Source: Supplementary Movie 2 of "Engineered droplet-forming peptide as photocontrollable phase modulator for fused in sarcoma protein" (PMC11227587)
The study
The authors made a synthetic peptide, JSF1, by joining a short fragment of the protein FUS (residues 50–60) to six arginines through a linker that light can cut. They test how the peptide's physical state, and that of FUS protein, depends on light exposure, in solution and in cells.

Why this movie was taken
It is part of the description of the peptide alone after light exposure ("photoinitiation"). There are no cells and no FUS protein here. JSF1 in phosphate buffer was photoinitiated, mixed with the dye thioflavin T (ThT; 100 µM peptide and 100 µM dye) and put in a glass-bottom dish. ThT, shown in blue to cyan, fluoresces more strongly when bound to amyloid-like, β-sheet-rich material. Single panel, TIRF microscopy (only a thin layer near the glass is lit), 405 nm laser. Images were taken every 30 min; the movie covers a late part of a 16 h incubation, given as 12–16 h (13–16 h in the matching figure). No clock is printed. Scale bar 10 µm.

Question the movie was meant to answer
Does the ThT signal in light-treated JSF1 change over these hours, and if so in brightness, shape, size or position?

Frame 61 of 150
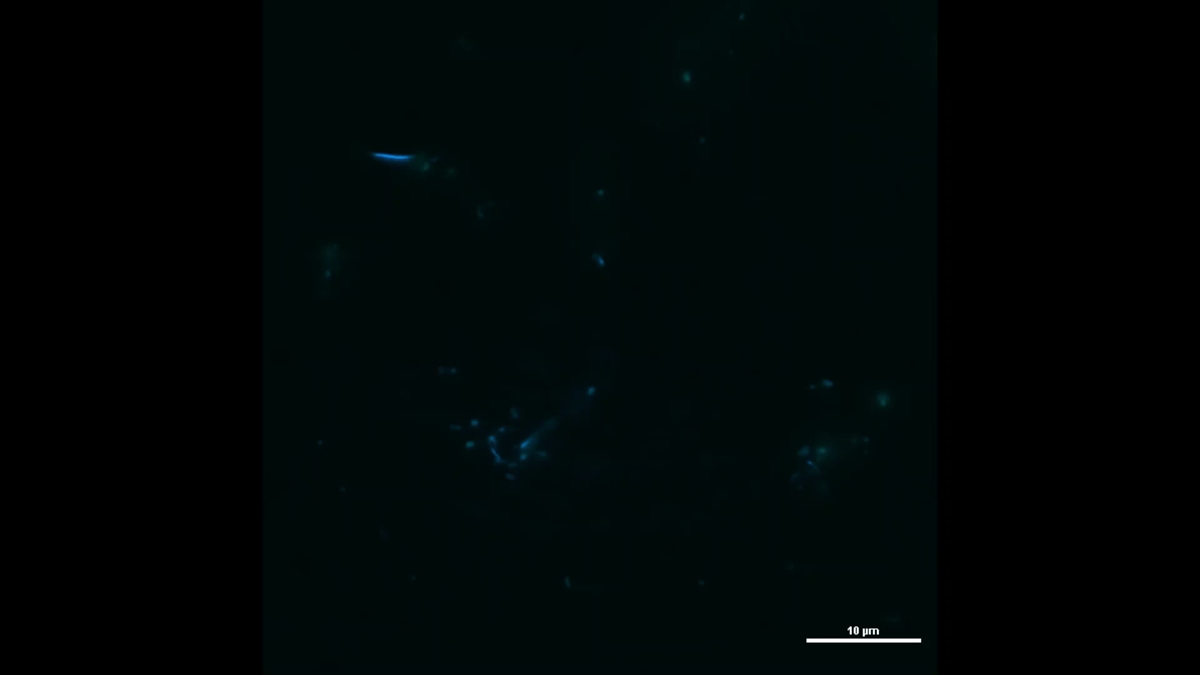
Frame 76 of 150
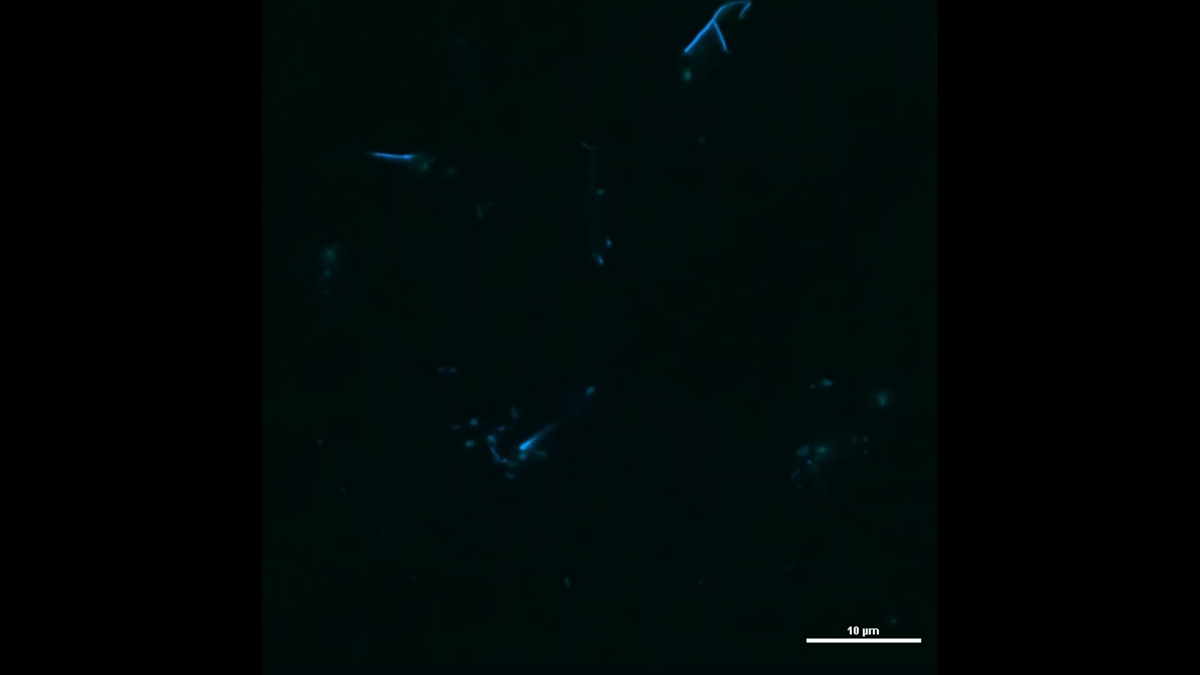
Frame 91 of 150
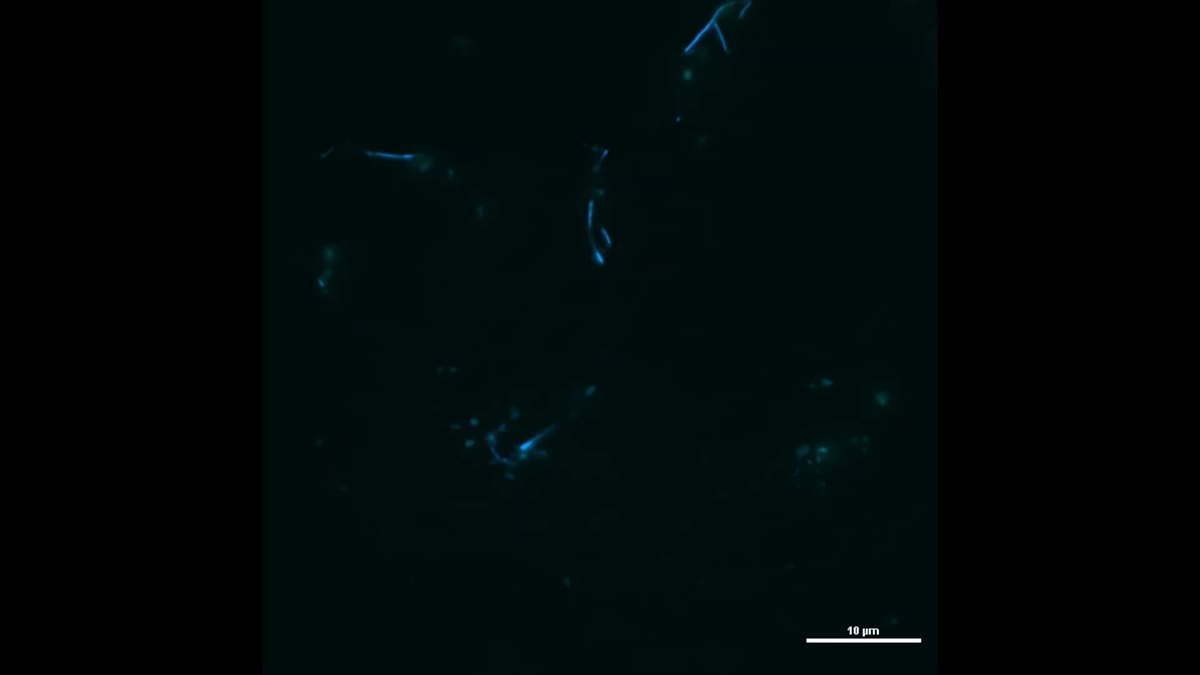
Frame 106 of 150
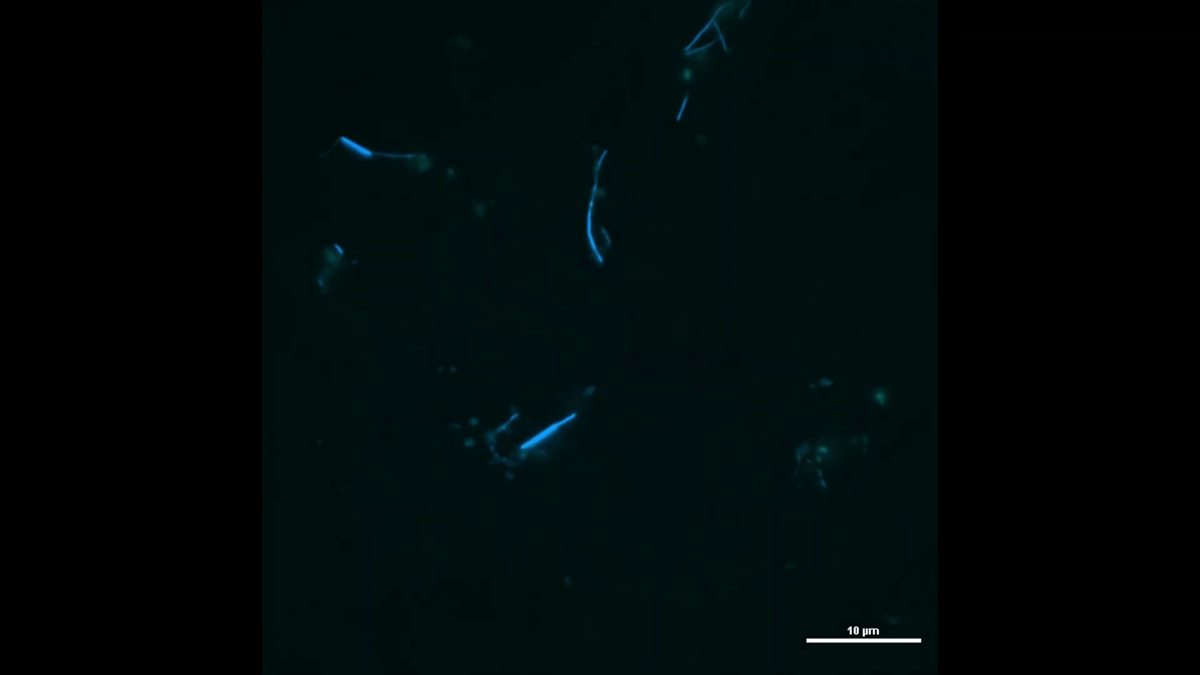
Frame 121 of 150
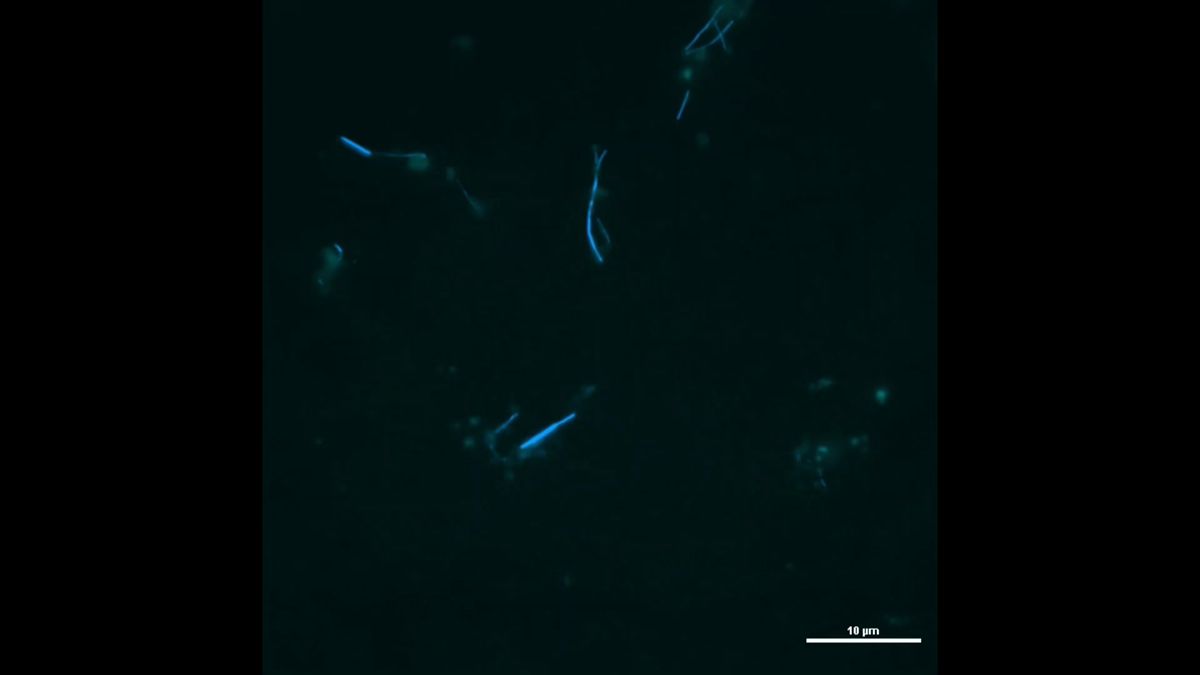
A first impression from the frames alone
The first fibre runs from a punctum to a hazy body, which swells and rounds as the fibre fades. Seen: the rod lengthens from a compact punctum toward haze already present in the first image and stops at it. The original thin rod then fades almost completely, while the haze becomes a smooth round body about 2 µm across. At frame 121 a thin strand joins the next two hazy bodies in the chain, and it is dim by frame 136. Known: low-complexity FUS segments can form reversible β-sheet fibres, and fibres and condensates can exchange peptide. Inference: the haze may first supply or capture the fibre tip and later take up peptide or dye released by the thin fibre. This would be a fibre-to-amorphous (or droplet) exchange, opposite to the usual one-way liquid-to-solid ageing. Bleaching of the thin fibre together with independent haze growth or contrast rescaling could look the same.

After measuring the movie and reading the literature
One fibre fades as its end blob brightens
In light-treated peptide, one fibre fades along its whole length while a blurry blob at its end brightens, but touching a fibre made no measurable difference to how much blobs brightened, and all ten fibre regions faded, so the film does not show material moving from fibre to blob.

Transfer of peptide from fibre to body cannot be tested directly here: there is no second label, exposure control, FRAP or raw intensity. What can be tested is whether the change depends on contact, and it does not measurably.

The movie is ten stills. One rod starts as a spot, lengthens from a fixed left end to about 4 µm and meets haze present from the start. It then fades from a blue excess of about 69 to 2 in its left half, while the body at its end becomes broad and smooth, about 1.7 µm across, though not truly round. A strand between the next two bodies appears and dims. The observation is right in outline, for one fibre and one body.

Contact with a fibre does not predict brightening. Bodies picked on the last still gain in 15 of 16 cases beside a rod and 9 of 10 far from one. Picked on still 100, which avoids favouring late bright bodies, it is 10 of 16 and 9 of 14, with medians 1.21 and 1.19. All 10 rod regions end below their peak and dim in both last steps. The first rod dims in both halves at constant width, without retreating from the body.

Some results go the other way. In the still-100 set the focal body ranks 3 of 35, and only 1 of 14 distant bodies beats it. Its largest gain follows the rod's largest loss by one step, though distant late-chosen bodies also gain most in that step. Fifteen of 35 bodies do not gain, so haze growth is selective. The rod also begins to fade while others still brighten. Transfer in this pair is therefore not excluded; I give it about 10%.

I favour two separate trends: loss of ThT signal from fibres, probably by bleaching or light damage, and late brightening of some peptide-ThT deposits. The cause is inferred. A thick rod appearing at the first rod's other end keeps dissolution into a shared pool possible. Rising background and two hues that Methods do not explain make intensity comparisons unsafe.

Fig. 2i shows this rod to 16 h with weaker haze; by my matching, the still where it is gone is not shown. Text searched does not mention fading. Controls lack such rods and bodies. The nearest opened work shows fibrils arising at condensate surfaces, and fibrils disassembling on warming. A repeat imaged only at start and end, with labelled peptide, would decide.

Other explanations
1. Selective transfer from rod 1 to its end body (the finding), about 10%. For: place; body gain follows rod loss by one step; focal body ranks 3 of 35 in the unbiased set. Against: contact has no measurable effect in either set; 10 of 10 rods dim; uniform dimming.

2. Fibre dissolution into a shared pool feeding new rods and bodies, about 17%. For: a thick rod appears at rod 1's other end as rod 1 dims (blue component 7081→3163 in rod 1, 1481→25980 in the new rod, stills 100→115); rod 1 starts to fade while others grow. Against: the new rod's blue component then also falls, to 9689; no end shortening or width change.

3. Focus, TIRF-depth or display change alone, about 13%. For: background rises fourfold; 7 of 10 rods peak in one still and all dim together after it. Against: rods stay sharp; rods fall while bodies rise in the same still; rod 1 fades earlier than the rest.

4. Two-signal colour overlay, a modifier of the others. Rods and bodies lie on separate green-blue branches (B/G about 1.7 and 1.0), so the display is not one colour table. Methods give one ECFP cube and one EMCCD. Independent scaling of two signals could exaggerate opposite trends; untested.

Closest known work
Nearest opened: PMC10533390. hnRNPA1 low-complexity condensates take up ThT weakly, then fibrils form at their surface and grow from soluble monomer or dissolving droplets. Same: dim bodies next to bright ThT fibres. Differs: droplet-to-fibre direction.
PMC6494871 (opened): hnRNPA1 fibrils that come and go with droplets, and self-disassembly on warming seen by AFM. Same: reversible low-complexity fibres. Differs: temperature-driven, AFM not ThT.
PMC5438369 (opened): concentrated ThT is red-shifted (490→570 nm), unlike fibril-bound dye; a possible, untested reason for two hues.
PMC5624930 (opened): photoswitching and photostability of ThT on insulin fibrils; other buffer and illumination.
PMC11288893 (abstract only): β-sheet at FUS droplet surfaces.
Laser damage to fibrils under ThT excitation is from memory; searches gave no paper to check it.
Left as new: only an undescribed fade of these fibres with haze brightening, of untested cause.

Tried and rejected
My first draft said that haze brightens everywhere and that thin rods fade most. A check contradicts both (15 of 35 still-100 bodies do not gain; fading is unrelated to peak brightness), and they are withdrawn, as is a timing figure in that draft that no call supports. Two-hue linear unmixing is unstable at still 85, with negative values; blue excess and masked green sums are used for the main tests. Half-maximum body area in stills 70-100 is spoiled by the rod tip; area growth of two comparison bodies is smaller or similar (stills 115→145: focal 187→303, isolated right 81→102, upper 66→98 px). Brightest rods approach saturation (blue about 250), so their fading may be understated.

